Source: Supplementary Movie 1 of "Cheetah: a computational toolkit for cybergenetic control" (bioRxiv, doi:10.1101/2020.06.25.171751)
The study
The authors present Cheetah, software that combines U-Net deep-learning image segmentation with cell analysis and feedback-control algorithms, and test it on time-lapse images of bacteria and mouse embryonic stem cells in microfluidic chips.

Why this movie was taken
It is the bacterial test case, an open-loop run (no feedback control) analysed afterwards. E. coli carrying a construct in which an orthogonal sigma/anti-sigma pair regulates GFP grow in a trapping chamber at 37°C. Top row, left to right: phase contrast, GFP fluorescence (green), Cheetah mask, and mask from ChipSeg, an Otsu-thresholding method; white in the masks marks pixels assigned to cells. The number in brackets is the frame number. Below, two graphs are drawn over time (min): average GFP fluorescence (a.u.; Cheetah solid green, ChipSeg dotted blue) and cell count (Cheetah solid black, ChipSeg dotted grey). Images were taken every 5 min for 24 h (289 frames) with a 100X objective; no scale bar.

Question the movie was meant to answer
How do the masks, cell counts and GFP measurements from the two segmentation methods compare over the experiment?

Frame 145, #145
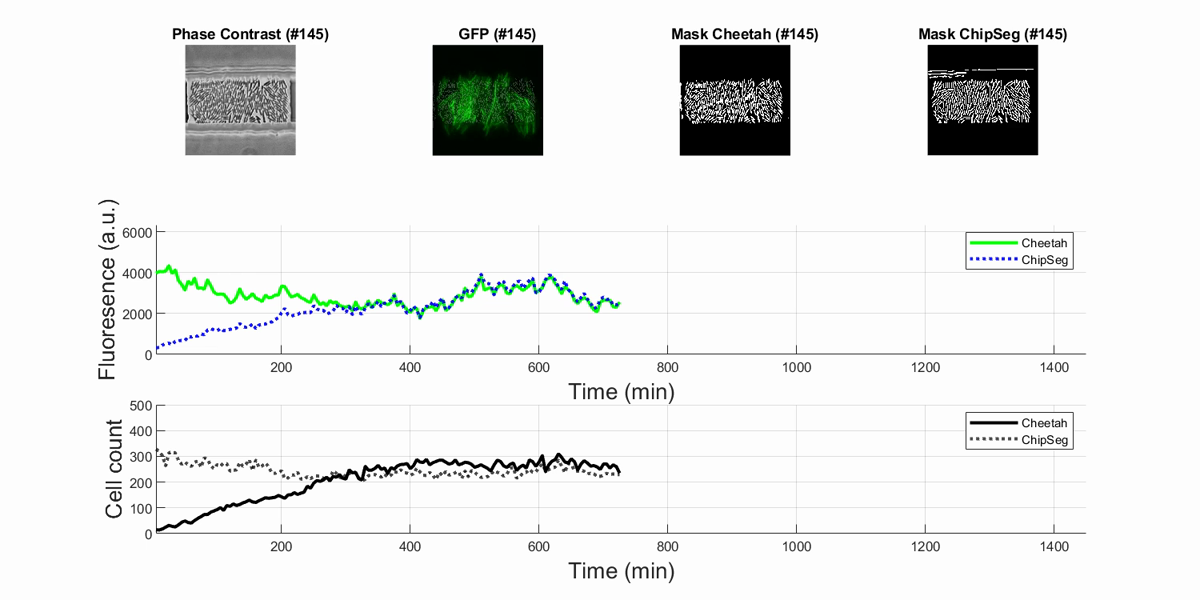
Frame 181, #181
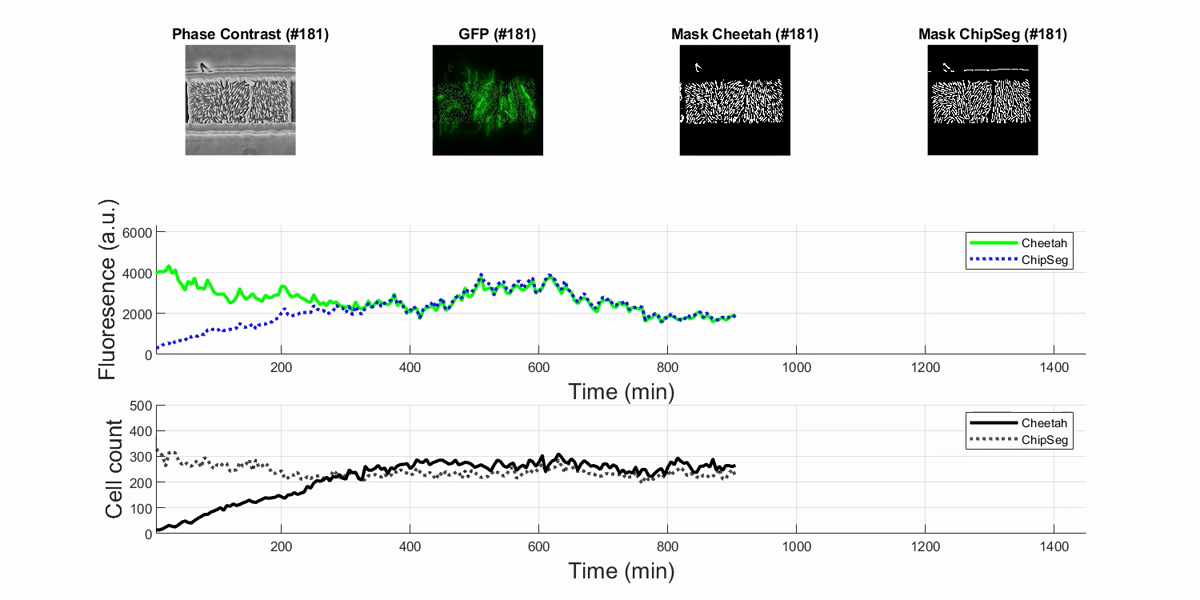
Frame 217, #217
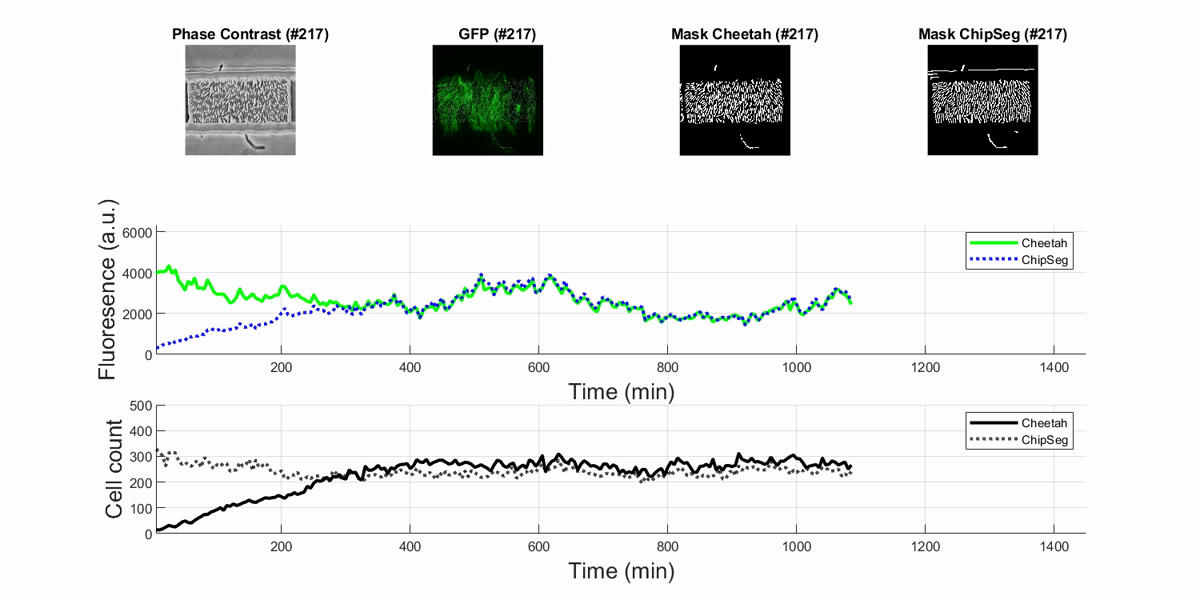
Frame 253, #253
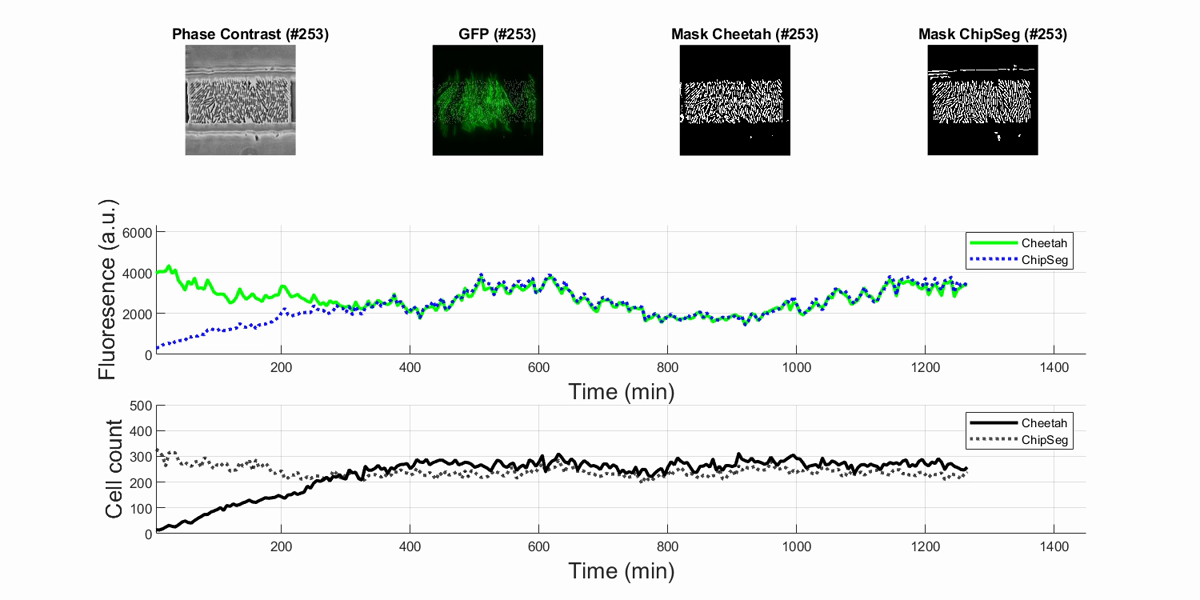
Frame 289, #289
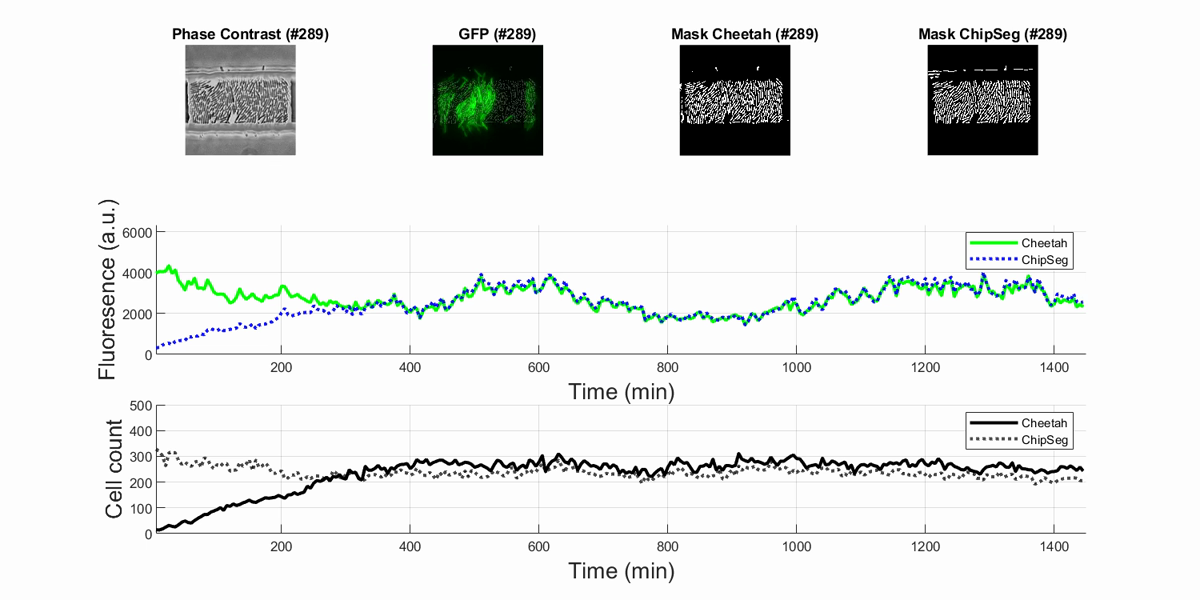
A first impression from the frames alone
A coherent, nearly non-fluorescent block arises in one lane and widens along the trap's long axis. Seen: a dim zone is present around #217-223, is a clear block by #253 (about a tenth of the trap length) and covers nearly a third by #289. It has fairly sharp edges, and its cells look normal in phase contrast and are masked normally. Inference: outflow runs toward the two open sides, so a lineage holding the trap midline should own a full-width lane. Widening along the length means it displaces bright neighbours. Chance lane drift could do this, as could faster growth of cells relieved of the sigma/GFP burden (circuit mutation, plasmid loss, or a heritable off state with excess anti-sigma). The spread would be selection for circuit loss, seen in space within one day.

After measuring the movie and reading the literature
Dark bacterial block widens despite slow growth
In one trap packed with glowing E. coli, a patch of cells with no detectable glow widened from about a seventh to a third of the trap's length in under four hours, although its cells expanded about three times more slowly than the bright band beside it, so faster growth does not explain the spread.

This is one block in one trap. No genetic or plasmid test can be run on it, and two tests limit the claim: strain along the trap inside the block covers under half of the widening, and the boundary's shift is no larger than ordinary sideways cell movement seen before the block (5 of 12 columns).

A rectangular trap, open along its two long sides, is full of E. coli making GFP. From about #215 (18 h) a small group near the founder end shows almost no GFP, and by #289 (24 h) a non-fluorescent block fills about a third of the trap's length. The first reader saw this correctly. It is not focus, lighting or display: the cells are sharp rods in phase contrast, a bright cell sits inside the dark area, and two renderings agree. Width is 34 px at #242, 54 at #257 and 77 at #287, of about 238.

The proposed reason, selection for faster growth, fails for the period of spread. I measured local stretching by registering successive phase images, after recovering known synthetic strains. After #256 the block expands 2.0% per 5 min (doubling near 173 min) and the bright band on its right 7.0% (near 49 min). The band was faster in 27 of 32 frame pairs, against 6 of 13 before the block formed. Against this, a moderately bright column on the left measured as slow as the block (faster in only 14 of 33 frames), so slowness is not shown to be unique to dark cells.

The slowing was gradual, and darkness preceded or accompanied it. Bright cells were not seen to convert: edge tracks that held lay in haze from bright neighbours. The block's left flank moves with its cells, while the right edge stays still. Slow growth, slow expulsion and ordinary lateral drift together are my reading; a systematic advantage is untested.

The cause is inferred. The medium held three antibiotics. Losing a resistance-bearing plasmid could remove GFP and then growth; a heritable circuit-off or dormant state remains possible. Re-culture on each antibiotic, plasmid PCR or a constitutive second colour would decide.

The paper does not report the block: its example images end at 400 min and it plots whole-trap averages. The nearest paper opened, PMC13674858, already shows that aligned lanes let populations of unequal growth coexist. What is left is a spontaneous dark, slow group that persists in a running trap, seen once.

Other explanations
1. Burden relief: dark cells outgrow bright ones (first reader). For: the block widens. Against: slower than the right band in 27 of 32 frame pairs. Under 0.03 for #256-289; an advantage before about #220 is not excluded (6 of 13, no difference).
2. Pure neutral boundary drift. For: 5 of 12 pre-block columns drift as far, and only the left edge moved. Not excluded; it explains the spread but not the darkness or slowness. Included in the 0.65 above.
3. Heritable circuit-off, dormant or toxic sigma/anti-sigma state. For: GFP differs between lineages throughout. Against: dark areas elsewhere are partial, and GFP does not predict strain outside the block columns (rho 0.03). About 0.3 as cause.
4. Death or leakage. For: nearly static. Against: strain stays above zero (0.017-0.023) and rods stay intact. About 0.1.
5. Arrest first, then photobleaching. For: non-growing cells would bleach. Against: darkness precedes or accompanies slowing; the early narrow windows are noisy (n 5-7 frames each). About 0.1.
6. GFP-negative contaminant. For: would be dark and drug-sensitive. Against: same morphology, starts inside the trap. About 0.05.
7. Defocus, illumination or display. Against: sharp phase, a bright cell inside the dark area, two renderings. Under 0.01.

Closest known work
NEAREST OPENED: PMC13674858 (passages), simulations of two populations in open-ended channels, citing the group's E. coli experiments. Same: rods form lanes; boundaries move by rare mid-channel invasions; populations of different growth rate coexist; for aligned rods faster growth protects but does not drive fixation. Differs: two seeded strains. Left as new: a spontaneous dark, slow group arising inside a running trap, n=1.
PMC10899753 (opened, passages): single-cell plasmid loss; loss of a toxin-antitoxin plasmid is followed by about 2 h of normal division and then a plateau. Same: delayed slowing. Differs: forced loss, toxin-driven, no packed trap.
PMC3779801, PMC10203111 (abstracts only): beta-lactamase producers protect sensitive neighbours. Same: possible reason for no lysis. Differs: no trap imaging.
PMC10718426 (abstract only): model of competition in open channels; no dark slow lineage.
PMC3817407 (abstract only): orthogonal sigma/anti-sigma switches; circuit background.

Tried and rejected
1. My earlier reading that the block widens simply by its own growth along the trap: measured strain along the trap is 0.0051 per frame against 0.0118 needed. Narrowed.
2. A retention advantage beyond drift: not distinguishable; 5 of 12 pre-block columns drifted at least 27 px in 30 frames.
3. Background-level area as width: haze delays the threshold, so half-level edges were used.
4. Recruitment of bright edge cells: 0.12-0.42 relative GFP at #256 was smooth haze. Tracks from the extreme left edge (x=160) lost registration (0.38-0.48) at #257 and do not count.
5. A bright arm that seems to fade at #253-257: its bright segment slides towards the right band.
6. Single ancestor: 16 points converge to about 23 x 11 px at #223, but some tracks cross a bright Y-shaped cell and correlation falls to 0.6-0.7, so unproven.
7. GFP versus growth as a general law: rho 0.03 outside the block columns.
8. Bright-area strain is noisy (registration about 0.4-0.7); the right band (0.72-0.86) is the better comparison. It dipped to 0.03 around #268-273.
9. Checks failed or returned nothing.

